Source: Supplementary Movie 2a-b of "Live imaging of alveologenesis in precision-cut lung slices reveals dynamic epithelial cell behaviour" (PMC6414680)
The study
The authors cut 300 µm slices from the lungs of C57BL/6 mice, mostly young pups, keep them alive in culture and film them for hours to study how alveoli, the gas-exchange airspaces, form after birth.

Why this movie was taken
It is part of setting up the method. Thick slices were filmed by widefield microscopy, which also collects out-of-focus light, and the image stacks were then processed by deconvolution software. Panel A (left) is the raw recording and panel B (right) the same field deconvolved. Green is a FITC-labelled antibody to EpCAM, a surface protein of epithelial cells; magenta is SiR-DNA, which labels all nuclei. The letter 'a' marks alveolar airspaces. No drug treatment is mentioned. Mouse age is not stated for this movie; postnatal day 3 is likely. The paper's 2D movies show the best-focused plane of an 11-plane stack (1 µm steps). Printed labels: duration 16 h, one image every 15 min, played at 12 frames per second; no running clock. The file may repeat the sequence (unsure). Scale bar 50 µm.

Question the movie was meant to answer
How does the recording compare before and after deconvolution, and what can be seen of the cells over time in each version?

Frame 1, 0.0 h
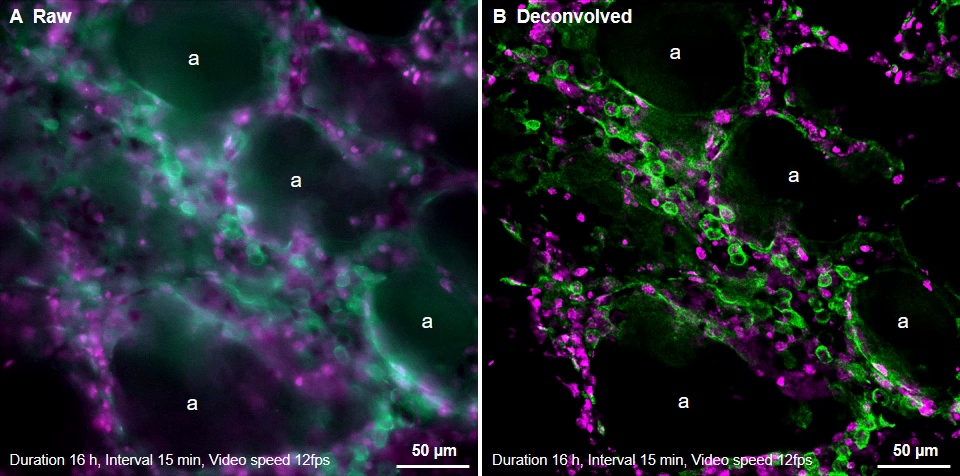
The slice holds neonatal mouse lung at a stage when large, simple airspaces are being divided into alveoli. In developing lung generally, ridges called secondary septa grow into the airspaces, carrying epithelium over a core of fibroblasts and capillaries. Flat type 1 epithelial cells provide the thin gas-exchange surface, while cuboidal type 2 cells make surfactant and can renew type 1 cells. This untreated recording asks how well such cells can be followed live, with and without deconvolution.

At the start, the tissue keeps this architecture: open airspaces separated by thick, crowded walls, as expected of immature lung. EpCAM rings roughly 10 µm across, clustered in the broad central wall, outline rounded epithelial cells, probably type 2. Thin EpCAM-positive stretches along airspace edges could be flattened epithelium or cells seen edge-on. Many SiR-DNA nuclei lack an EpCAM outline, notably in the narrow wall between the lower airspaces; these are probably mesenchymal, endothelial or immune cells, though incomplete antibody penetration could also leave epithelium unlabelled. Some nuclei are small and intensely stained, perhaps condensed in cells damaged by slicing.

In the raw panel, light from other depths veils the walls and spills into the airspaces; deconvolution resolves individual membranes and nuclei. One frame cannot show which cells move.

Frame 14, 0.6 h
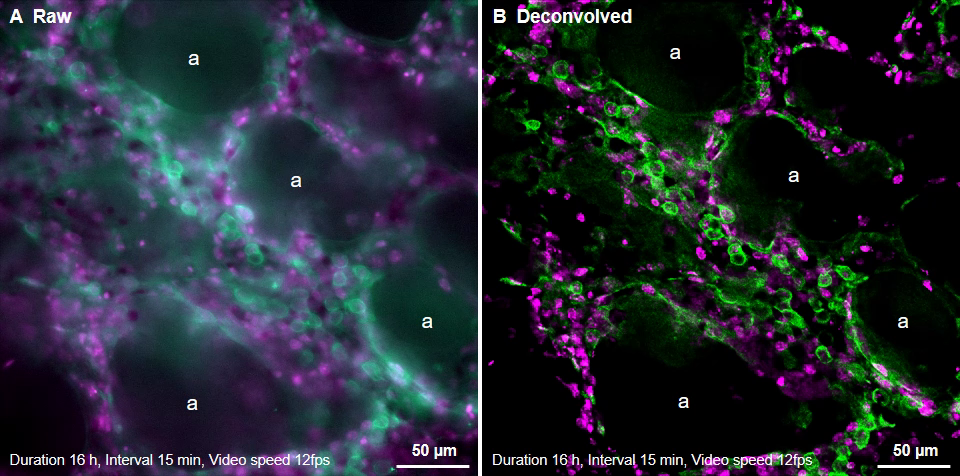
The lung walls hold steady while at least one cell crawls beside them. The raw panel has shown six images, so 1.25 h have passed at 15 min each; I use this recording time from here, because the labels run about twofold slow. The EpCAM-positive clusters keep their neighbours, and no airspace visibly narrows, opens or gains a septum.

In the dim space between the central wall and the thin strand below it, a small elongated nucleus moves step by step about 13 µm away from the wall, roughly 11 µm per hour. Nuclei around it stay put, so tissue drift does not carry it. It has no EpCAM outline; an immune cell or a crawling mesenchymal cell are both possible.

The contrast fits epithelium anchored to matrix and neighbours beside a few loosely attached cells. Septum growth is expected to take longer than this. I see no division or fragmenting nucleus. The deconvolved panel is held on one image, so its unchanged nuclei say nothing about stillness.

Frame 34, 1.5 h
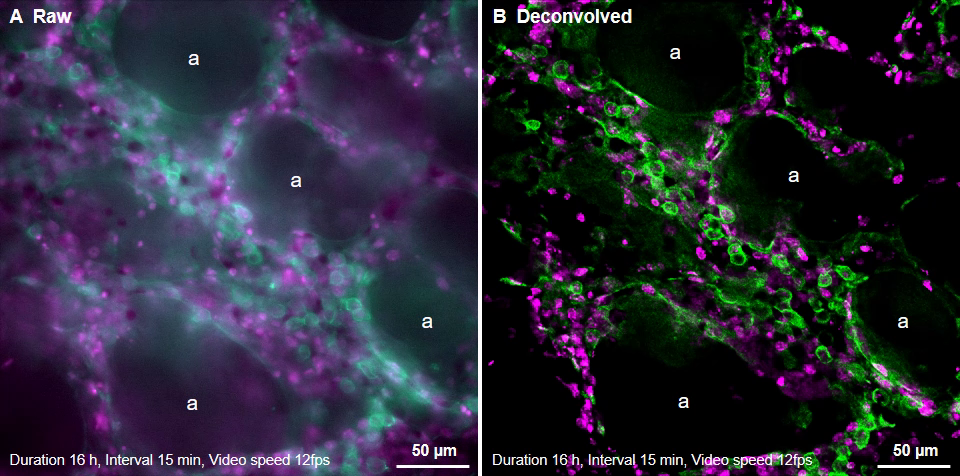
The wall scaffold stays put while single cells keep moving and changing shape (1.25–3.25 h of recording). The crawling nucleus left of the central wall advances another 9 µm or so by 2.0 h and then fades. Similar nuclei show faintly nearby later, but I cannot tell whether they are the same cell. Dark round bodies in this space also change position; passive blood cells or debris could do that.

The isolated EpCAM-positive cell in the left tissue goes from angular to round by about 2.5 h. Against it a thin SiR-DNA streak, roughly 10 µm long, appears at 2.25–2.5 h and becomes two compact spots by 2.75 h. The spots do not separate further, so a lobed nucleus squeezing past or a condensing one fits better than division, though none is proved.

SiR-DNA haze climbs over the whole field, including the cell-free airspaces, veiling the EpCAM outlines. Dye spreading, more out-of-focus light or display scaling could cause it, so EpCAM loss need not be invoked. The deconvolved panel is still held, and no septum advances.

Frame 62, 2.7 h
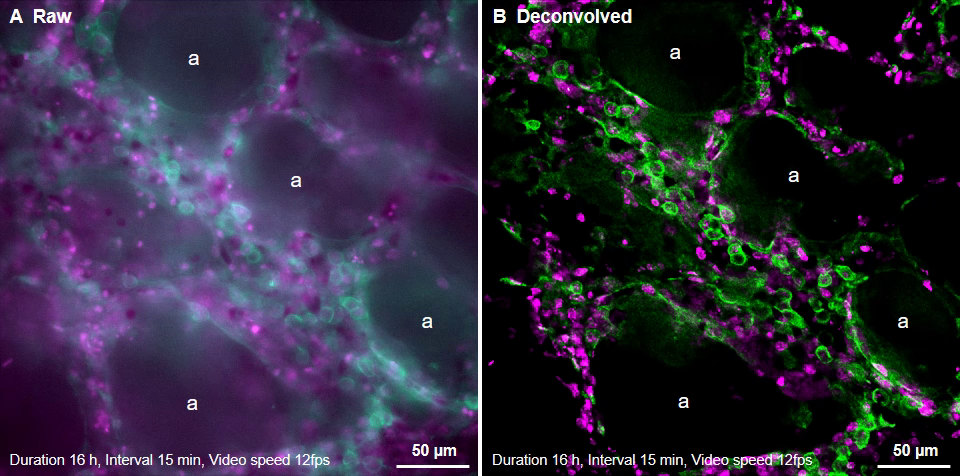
The wall framework and the EpCAM-positive clusters hold their places while a few cells change within and beside them (3.25–6.0 h of recording). At the junction where the thin strand meets the left wall, a diffuse SiR-DNA body tightens by about 4.5 h, elongates, and shifts some 13 µm along the strand between 4.75 and 5.75 h, 8 µm of it in the last 15 min, then fades. Lengthening before a jump fits a crawling cell, perhaps an immune cell, though no marker identifies it.

A nucleus in the wall above the lower airspace brightens at about 5.0 h and stays put; it may be condensing or have risen into focus. At the upper corner of the wall beside the right-hand airspace, bright SiR-DNA spots appear over a faint round nucleus at 5.25 h and draw into a clump by 6.0 h. I see no separating chromosomes.

Several dark bodies, about 7 µm across, keep their positions; their size and FITC loss would fit trapped red blood cells. No septum advances, and the deconvolved panel is still held.

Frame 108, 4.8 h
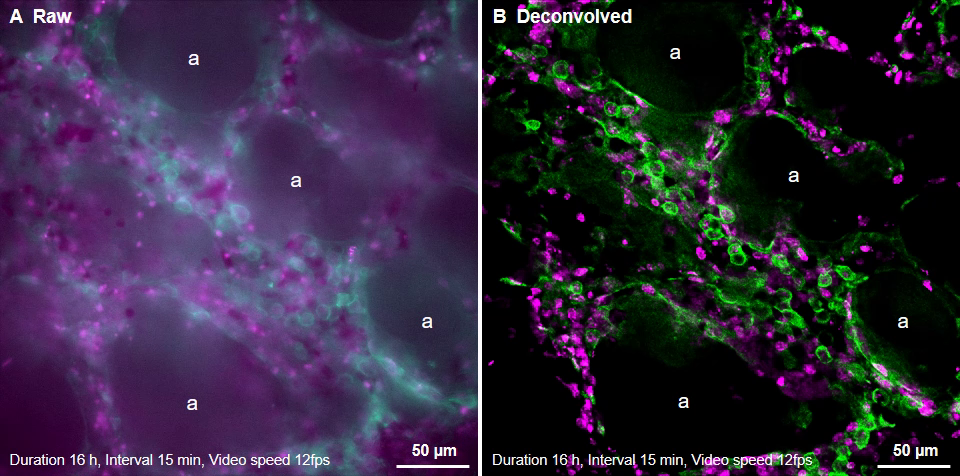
The wall scaffold still holds while individual nuclei change (6.0–10.5 h of recording). The nucleus that brightened above the lower airspace stays bright until about 7.5 h, nearly three hours in one place, and is back to background by 8.25 h, without a daughter pair. That is too long for a quick passage of a moving cell; slow refocusing or a condensing nucleus remain possible.

The clump at the upper corner of the right-hand airspace wall becomes a bar about 9 µm long by 6.5 h, thickens around 7.5 h, and is lumpy or spotted from 8.75 to 10.5 h. This could be a dying nucleus, a lobed immune cell, or chromosomes stalled in mitosis, since the bar never separates. In cultured human cells, SiR-DNA plus light impairs chromosome separation (PMC10509460), but nothing here shows a spindle.

Patches lacking FITC light gather in the upper left tissue into a larger one by about 9 h; pooled red cells could explain this, though that is a guess. Clustered epithelial cells keep their positions while SiR-DNA haze rises and EpCAM contrast falls. No septum advances; the deconvolved panel is still held.

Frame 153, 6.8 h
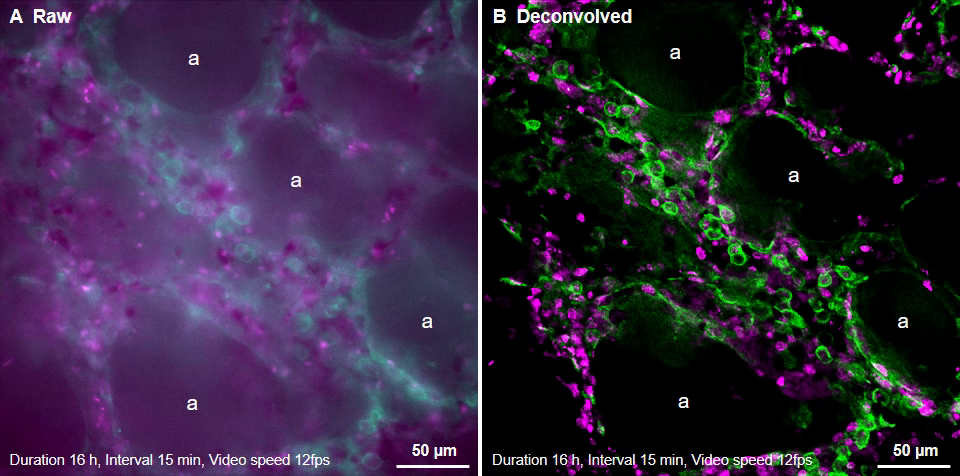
The wall scaffold remains anchored while small bodies within it continue to change (10.5–15.0 h of recording). The spotted SiR-DNA body beside the right-hand airspace stays tightly clustered to about 11.5 h, fades by 12.0 h and is hardly distinct by 13.5 h. The spots do not spread apart. They could be a dying nucleus being cleared, a lobed immune cell leaving focus, or a mitosis that failed. Bright spots also sharpen in the upper left tissue, and by 14.5 h a short row of three stands out in the strand between the two right-hand airspaces, where faint round nuclei lay before, so such changes are not confined to one place.

The large patch lacking FITC light in the upper left breaks up and others appear lower down, which fits shifting blood cells, though focus could contribute. The single dark body near the lower airspace stays put.

EpCAM-positive cells keep their neighbours. One in the upper cluster becomes a clear ring, perhaps by rounding up, or because blur around it fades. No septum advances, and the deconvolved panel is still held.

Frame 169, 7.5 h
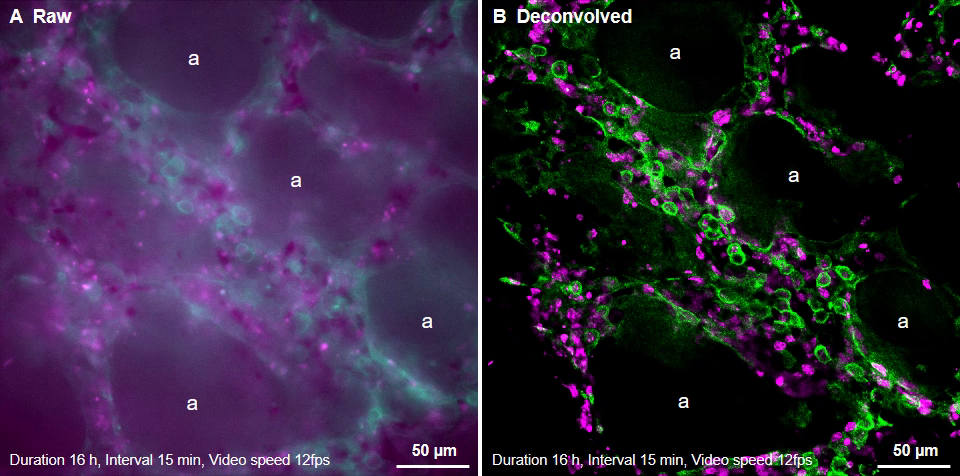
Most of the epithelium is still anchored as the raw recording reaches its end (15.0–16.0 h). Patches lacking FITC light gather again in the upper left tissue into a larger, branched form, as red cells filling a branching vessel might, though this is a guess. The three SiR-DNA spots between the right-hand airspaces hold their places. No septum advances.

The raw pass has now shown 65 images, exactly 16 h at 15 min intervals, and then stops. At the last step the deconvolved tissue changes for the first time, so the panels play in turn and this is probably its second image, 15 min after the start, not late tissue. EpCAM rings in the central wall keep their places. The small elongated nucleus between that wall and the thin strand shifts slightly outward, as in the raw pass. Many other nuclei change apparent shape or brightness together, which suggests refocusing or processing more than cells moving at once.

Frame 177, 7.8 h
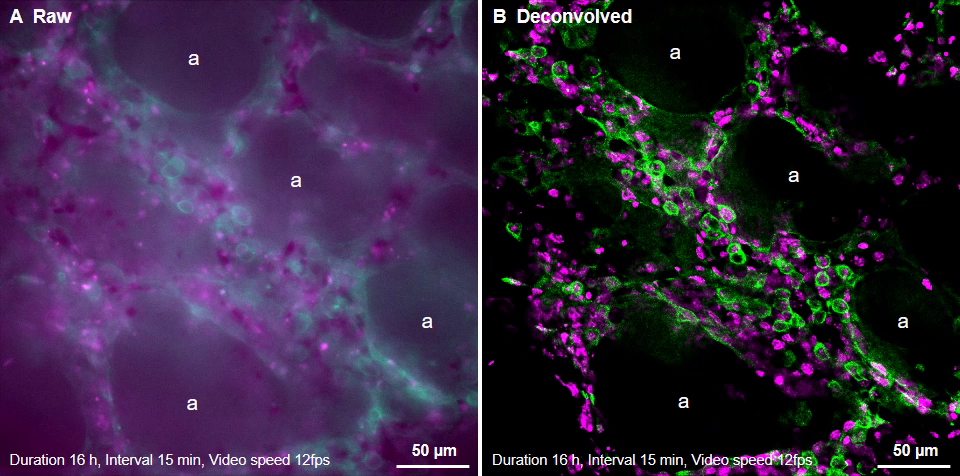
The epithelium stays anchored while one loosely attached cell crawls beside it (0.25–1.0 h of the deconvolved pass). The small elongated nucleus between the central wall and the thin strand lies about 10 µm from its starting position by 1.0 h, matching the path in the raw view, so deconvolution did not create this movement. Neighbouring nuclei do not follow it. It lacks an EpCAM outline, and its identity is unknown.

The EpCAM rings in the central wall keep their shapes and neighbours, including a touching pair, one with a nucleus in this plane and one without. No septum advances.

The SiR-DNA signal strengthens, drops to less than half its area at 0.75 h, then largely returns at 1.0 h. The raw nuclei show no such dip at the same recording times, so the flicker comes from processing and not from cells leaving or losing dye. Single disappearances of a deconvolved nucleus are therefore weak evidence. I see no division; an hour is too little for visible septation.

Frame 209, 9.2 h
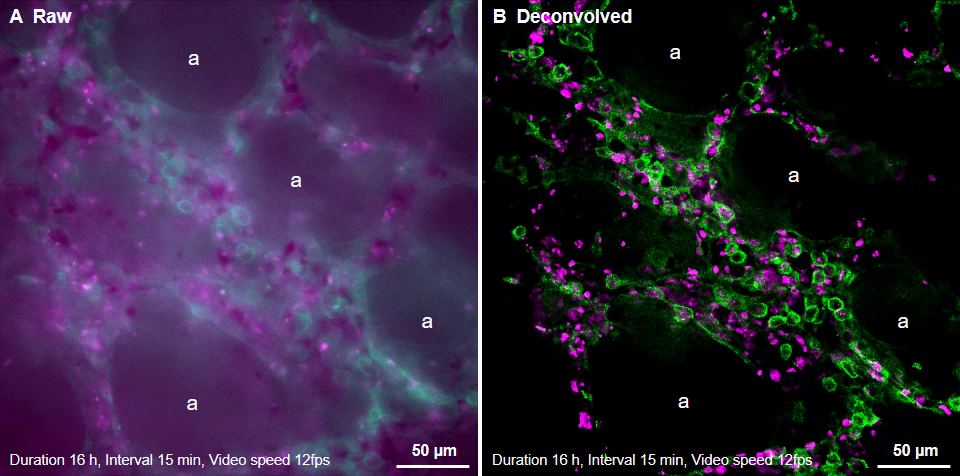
The epithelium keeps its broad layout but is not rigid (1.0–4.25 h of the deconvolved pass). The isolated EpCAM-positive cell in the left tissue goes from angular to round, as it did in the raw view, so the cell may really round up; focus could still contribute. From 2.5 h a thin SiR-DNA body lies against it and becomes two spots, again as in raw. The crawling nucleus left of the central wall continues to 2.0 h, having covered about 22 µm since the start, and then drops out; the small nucleus farther left stays put. On the lower airspace edge, an EpCAM-positive cell shows its nucleus, with a thin border along the wall, probably flattened epithelium seen edge-on.

Between the right-hand airspaces, a round nucleus becomes knobbly by about 3.0 h and breaks into clumps by 4.25 h, resembling apoptotic fragmentation. At the same recording times the raw nucleus is still one round body that only dims. The fragments are therefore probably made by deconvolving a weakening signal. Other nuclei fading across the field need not be dying or leaving either. I see no division or advancing septum.

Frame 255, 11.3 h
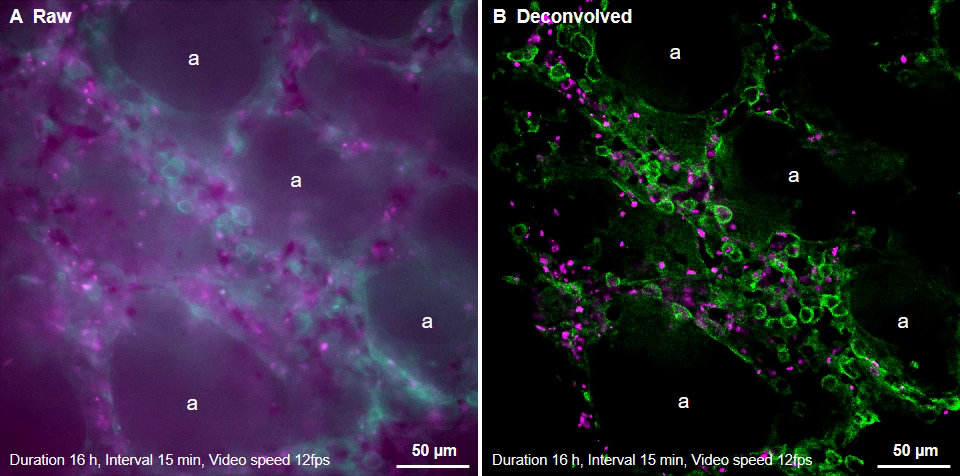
The epithelial cells stay joined while some pairs pivot or become clearer as units (4.25–8.75 h of the deconvolved pass). The axis of the touching pair in the central wall has turned by roughly 25° since the start, mostly before 7 h, a turn also visible in the raw view. Near the right-hand airspace, two EpCAM-positive cells come to share a straight wall inside one rounded outline about 16 µm across. Cells rearranging or a slightly different optical level could produce that.

By about 6 h, a thin EpCAM-positive line emerges along the left side of the central wall and persists. It appears in place rather than growing from a tip, so it is probably flattened epithelium, not a new septum.

At the upper corner of the right-hand airspace wall, SiR-DNA spots at about 5.25 h become a bar by 6.5 h and then a thick clump, as in raw, so this nuclear change is real though its cause is unknown. By contrast, the clumped nucleus in the strand vanishes by about 6.5 h while raw still shows it, dim but whole, at 7.75 h. SiR-DNA nuclei drop out across the field, so these losses partly reflect weak signal.

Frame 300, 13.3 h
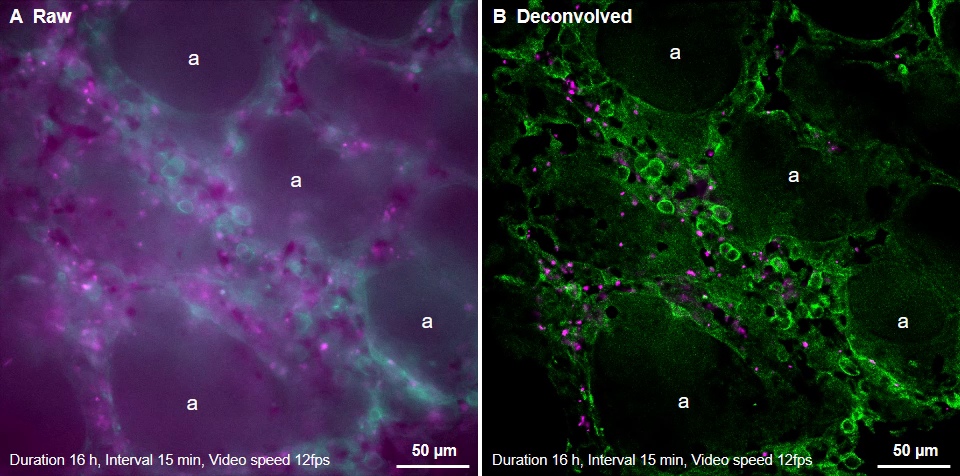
The epithelial framework remains anchored while its labels weaken (8.75–13.25 h of the deconvolved pass). The touching EpCAM pair stays together and sharpens, but several rings beside the right-hand airspace open into arcs. A changing optical section or antibody loss could do this; cell flattening or death is not excluded. EpCAM haze rises even inside the airspaces from about 11 h, whereas FITC light there stays flat in raw at the same times, so amplified background is likelier than new protein. The thin edges emerging around the right-hand airspaces are therefore probably existing walls, not new septa.

At the upper corner of the right-hand airspace wall, the elongated SiR-DNA body becomes separate spots by 10.75 h, shrinks at 11.5 h and is gone by 12.75 h. The raw view fades at nearly the same times, so the nuclear change is real. Death with fragmentation, failed mitosis or a lobed immune cell leaving focus remain possible. Dark gaps stand out as the haze rises; the one between the right-hand airspaces was already dark in raw from the start, though its shape shifts, so it did not newly open. Red cells would still fit.

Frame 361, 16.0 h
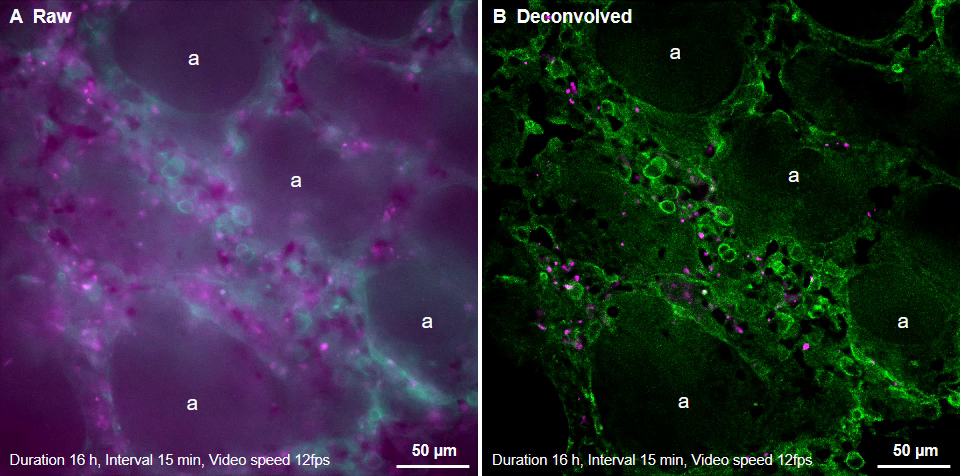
The epithelium finishes the recording still anchored, while nuclei and probable blood cells change around it (13.25–16.0 h). In the strand between the right-hand airspaces, faint SiR-DNA spots appear at about 14.5 h and brighten by 15.0 h into an upper spot and a two-lobed lower one, forming a row of three that then dims without spreading. The raw view shows the same row from 14.5 h, over what had been faint round nuclei, so it is not a deconvolution artefact. A dying nucleus breaking up, a lobed immune cell or refocusing are all possible.

The touching EpCAM pair stays joined, its rings overlapping slightly more through small movement or a shifted optical section. The large FITC-poor gap within the central wall and the dark body near the lower airspace stay put; red cells remain a guess.

The last new image, the 65th, completes 16 h; after it the picture is held, so later stillness is not quiet tissue. Across the recording I saw no septum advance and no convincing division. Deconvolution made epithelial neighbours easier to follow, but it also broke up or erased nuclei that raw still shows.

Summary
Neonatal lung builds its gas-exchange surface by dividing airspaces with septa, ridges of epithelium over fibroblasts and capillaries. The panels play in turn: each shows 65 images, exactly 16 h at 15 min, raw at labels 0–7.3 h and deconvolved to 14.6 h. They can be matched image by image; hours below are true recording time.

In both versions, airspaces stayed open and wall layout held. Most EpCAM-positive cells, probably type 2, kept their neighbours, as anchored epithelium should, though one touching pair turned by roughly 25° and one isolated cell rounded up. Around them, a small EpCAM-negative nucleus crawled about 22 µm in the first 2 h, and another body shifted 13 µm along a strand at 4.75–5.75 h. A SiR-DNA body beside the right-hand airspace condensed from 5.25 h, became a bar and then spots, and faded by about 13 h. FITC-poor gaps, present from the start, changed shape. I saw no advancing septum or convincing division.

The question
The movie answers this well, because the two versions can be matched. Before deconvolution, walls, airspaces and bright epithelial clusters can be followed, but haze hides many cell boundaries. Afterwards, individual EpCAM outlines and nuclei separate. The crawling nucleus, the condensing body and the final three-spot row appear in both, so they are not processing artefacts. Deconvolution also misleads. SiR-DNA area drops by more than half at 0.75 h and recovers, while raw nuclei do not dip. Between the right-hand airspaces a nucleus appears to fragment and vanish (3–6.5 h) while raw shows it round and whole, only dimming. Distinct deconvolved SiR-DNA spots fall from about 430 at 1 h to 84 at 16 h; raw nuclear contrast also falls under rising haze, so this is not a cell count. Late EpCAM haze fills airspaces where raw FITC stays flat. Focus change still limits claims about migration, death or septation.

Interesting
1. A SiR-DNA body condenses, forms a bar about 9 µm long for some 1.75 h, then breaks into spots. It could be a dying nucleus, a lobed immune cell, or stalled mitosis; SiR-DNA with light impairs chromosome separation in cultured human cells (PMC10509460). I am confident of the change, not its cause. A caspase-3/7 reporter with CD45, and a genetic histone reporter without SiR-DNA, filmed in 3D every 1–2 min, would separate these.

2. A few EpCAM-negative cells crawl at about 11 µm per hour while epithelium stays anchored. They may be immune or mesenchymal cells; confidence in the movement is high, in identity low. CD45 and PDGFRα reporters would test this.

3. FITC-poor gaps merge, branch and shift, while some single dark bodies stay put. Red cells in capillaries would fit, as would spaces opening in the tissue; my confidence is low. TER-119 and CD31 labels, or slices from blood-flushed lungs, would test this.

